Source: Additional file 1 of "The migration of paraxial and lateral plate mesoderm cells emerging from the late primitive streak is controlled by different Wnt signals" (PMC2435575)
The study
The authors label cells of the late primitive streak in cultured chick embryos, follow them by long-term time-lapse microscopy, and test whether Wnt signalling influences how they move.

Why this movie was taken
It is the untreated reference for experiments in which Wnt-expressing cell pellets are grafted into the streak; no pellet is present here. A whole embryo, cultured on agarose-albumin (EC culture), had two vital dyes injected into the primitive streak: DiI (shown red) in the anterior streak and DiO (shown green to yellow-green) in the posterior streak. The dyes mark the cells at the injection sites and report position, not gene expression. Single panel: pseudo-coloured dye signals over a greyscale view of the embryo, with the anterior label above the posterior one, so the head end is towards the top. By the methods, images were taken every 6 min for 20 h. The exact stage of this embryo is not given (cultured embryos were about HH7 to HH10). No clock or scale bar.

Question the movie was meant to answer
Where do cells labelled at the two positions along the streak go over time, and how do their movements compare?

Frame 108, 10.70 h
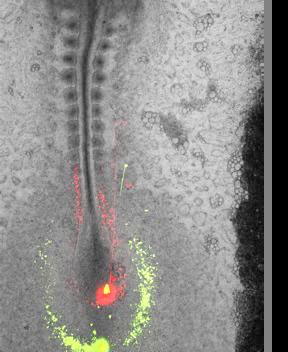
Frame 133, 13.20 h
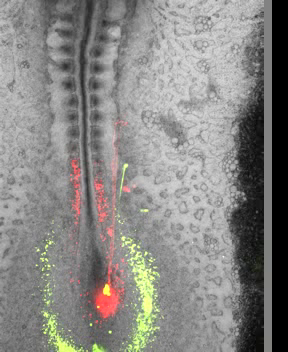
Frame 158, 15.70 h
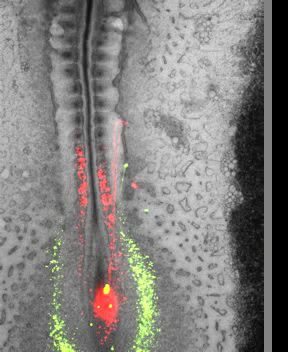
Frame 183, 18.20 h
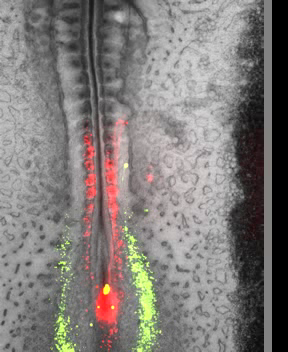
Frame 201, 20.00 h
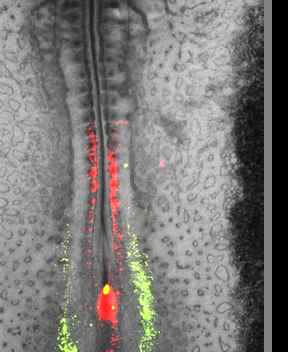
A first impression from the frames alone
DiI cells still line the midline behind a core that no longer moves. The frames show the DiI core almost stationary from about 13 to 14 h, while separate DiI cells string out behind it along the midline and shift sideways with the axis although the core does not. The moving cells are therefore part of living axis tissue, whereas the bright core may not be. Established work describes resident axial and paraxial progenitors near the node and anterior streak that stay with the regressing end. Inference: a few DiI cells may have remained in such a progenitor zone while most of their labelled neighbours were shed into somites. They could instead be cells sheared from the core.

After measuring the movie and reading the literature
Dyed cells move tailward past a parked blob
Late in the movie the bright red dye blob stops moving while a loose string of red dots (12 of 12 tracked) keeps travelling tailward along the midline, as expected if the tail end of the embryo is stretching and carrying labelled cells with it.

What cannot be decided comes first. No section, marker or lineage exists for these dots, the node is not clearly visible, and the tail end lies outside the field. So whether they are resident progenitors is untested.

Chick embryos lengthen as the primitive streak retreats tailward. Most anterior-streak cells are shed into the paraxial mesoderm, but some can stay at the retreating end. The first reader proposed that red dots behind a parked dye core are such stayers.

The observation holds in this embryo. From about frame 137 the core stays within 3-4 px. Below it, red dots appear on the midline after about frame 130, while flank windows stay empty. All 12 of 12 long tracks there move tailward at 0.33-0.62 px per frame, so this is not display noise.

Their motion fits midline stretching: red cells further headward move the other way, and the fitted zero lies near the core. A DiO spot on the midline travels at the same speed as the dots. Brightfield texture agrees until about frame 175, narrowly, and gives no consistent answer later.

The claim that the core is dead dye is weaker. In favour, it does not lengthen, and three DiO spots in or beside it are fixed to the field. Against, tissue flanking the core is also nearly still, 8 of 27 tracks within the core area move tailward, and one DiO spot inside it moved about 9 px before slowing. A cohesive lump at the stationary point of the stretch is almost as likely. The sideways evidence does not decide it: left tissue converges on a nearly still right side.

Of the 12 tracks, 4 begin at the core's edge. This fits shedding from the core as well as cells emerging from beneath its glare.

The paper already pictures this. Fig. 3A is this movie, and Fig. 1B, one independent embryo, shows a stronger tailward string at 15-20 h. The text, read in full, does not discuss it. Later work established the biology: posterior-node cells remain resident during regression (PMC8812687), and 65% of tracked anterior-streak epiblast cells stay in the streak for more than 7 h, with descendants in the tail bud (PMC8260230).

Conclusion: a real, ordinary feature, with nothing new in mechanism. In this movie the core is a poor guide to where separate labelled cells go after about 13 h. Sections through the string, or sparse nuclear labelling in a field following the tail bud, would settle their identity.

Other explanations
1. The core is living or cohesive tissue at the point where headward and tailward motion cancel. For: fitted zero at y about 288, smooth deceleration, nearly still flanks at the same rows. Against: its lower edge at y about 320 does not advance although dots a few pixels below move at 0.4-0.6, and it does not lengthen. 40%.
2. Dots shed or sheared from the core rather than kept in a progenitor zone. For: 4 of 12 tracks begin at the core edge, some as late as f184-188. Against: cells emerging from under the glare look the same. 35%; compatible with elongation as the carrier.
3. Active tailward migration of single cells. For: they outpace far-flank DiO at the same rows. Against: a DiO spot on the midline has the same speed and brightfield midline moves the same way. 10%.
4. Debris outside the embryo. Against: proven static spots do not move, all 12 dots do. 5%.
5. Endoderm or another layer: single wide-field plane, cannot be tested. 15%.
6. Flicker or compression: long smooth tracks and empty flank windows. 1%.

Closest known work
Nearest: PMC8812687 (opened, keyword passages). DiI fate map of the chick node at HH8: anterior-node cells leave, posterior-node cells keep contributing to the older node, and live imaging shows resident cells travelling with regression. Same: labelled cells kept at the regressing end while others are left in the axis. Different: node label, position and lineage established.
PMC8260230 (opened, keyword passages): anterior-streak epiblast follows the node; 65% of tracked anterior-streak cells stay in the streak for more than 7 h, and descendants reach the tail bud. Different: electroporated single cells, SOX2/T.
PMC2435575 (source, opened): Figs 1B and 3A picture the string without comment.
PMC6340148 (title and abstract only): mouse progenitors around a stable niche.
Left as new: only the description that, in this one embryo, 12 of 12 dots keep moving tailward after the core stops.

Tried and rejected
Brightfield correlation gave tailward midline motion falling to 0 late. A repeat with longer lag gave 0.30, 0.30 and 0 px/frame by period; with static background removed it gave 0.40, -0.40 and 0.40. The late midline tissue speed is therefore undetermined. Beside the core the correlations are too weak (r 0.03-0.29) to use. Whole-pixel shifts, dye masks and H.263 compression all bias toward zero.
A first velocity script failed, and was fixed.
My earlier claim that the core is decoupled from tissue was lowered, because flanking tissue at its rows is nearly still too. The first reader's sideways argument is weakened for the same reason: converging tissue alone could leave the core in place.
The gap to the tail end could not be measured, because the DiO core leaves the field at about f110.

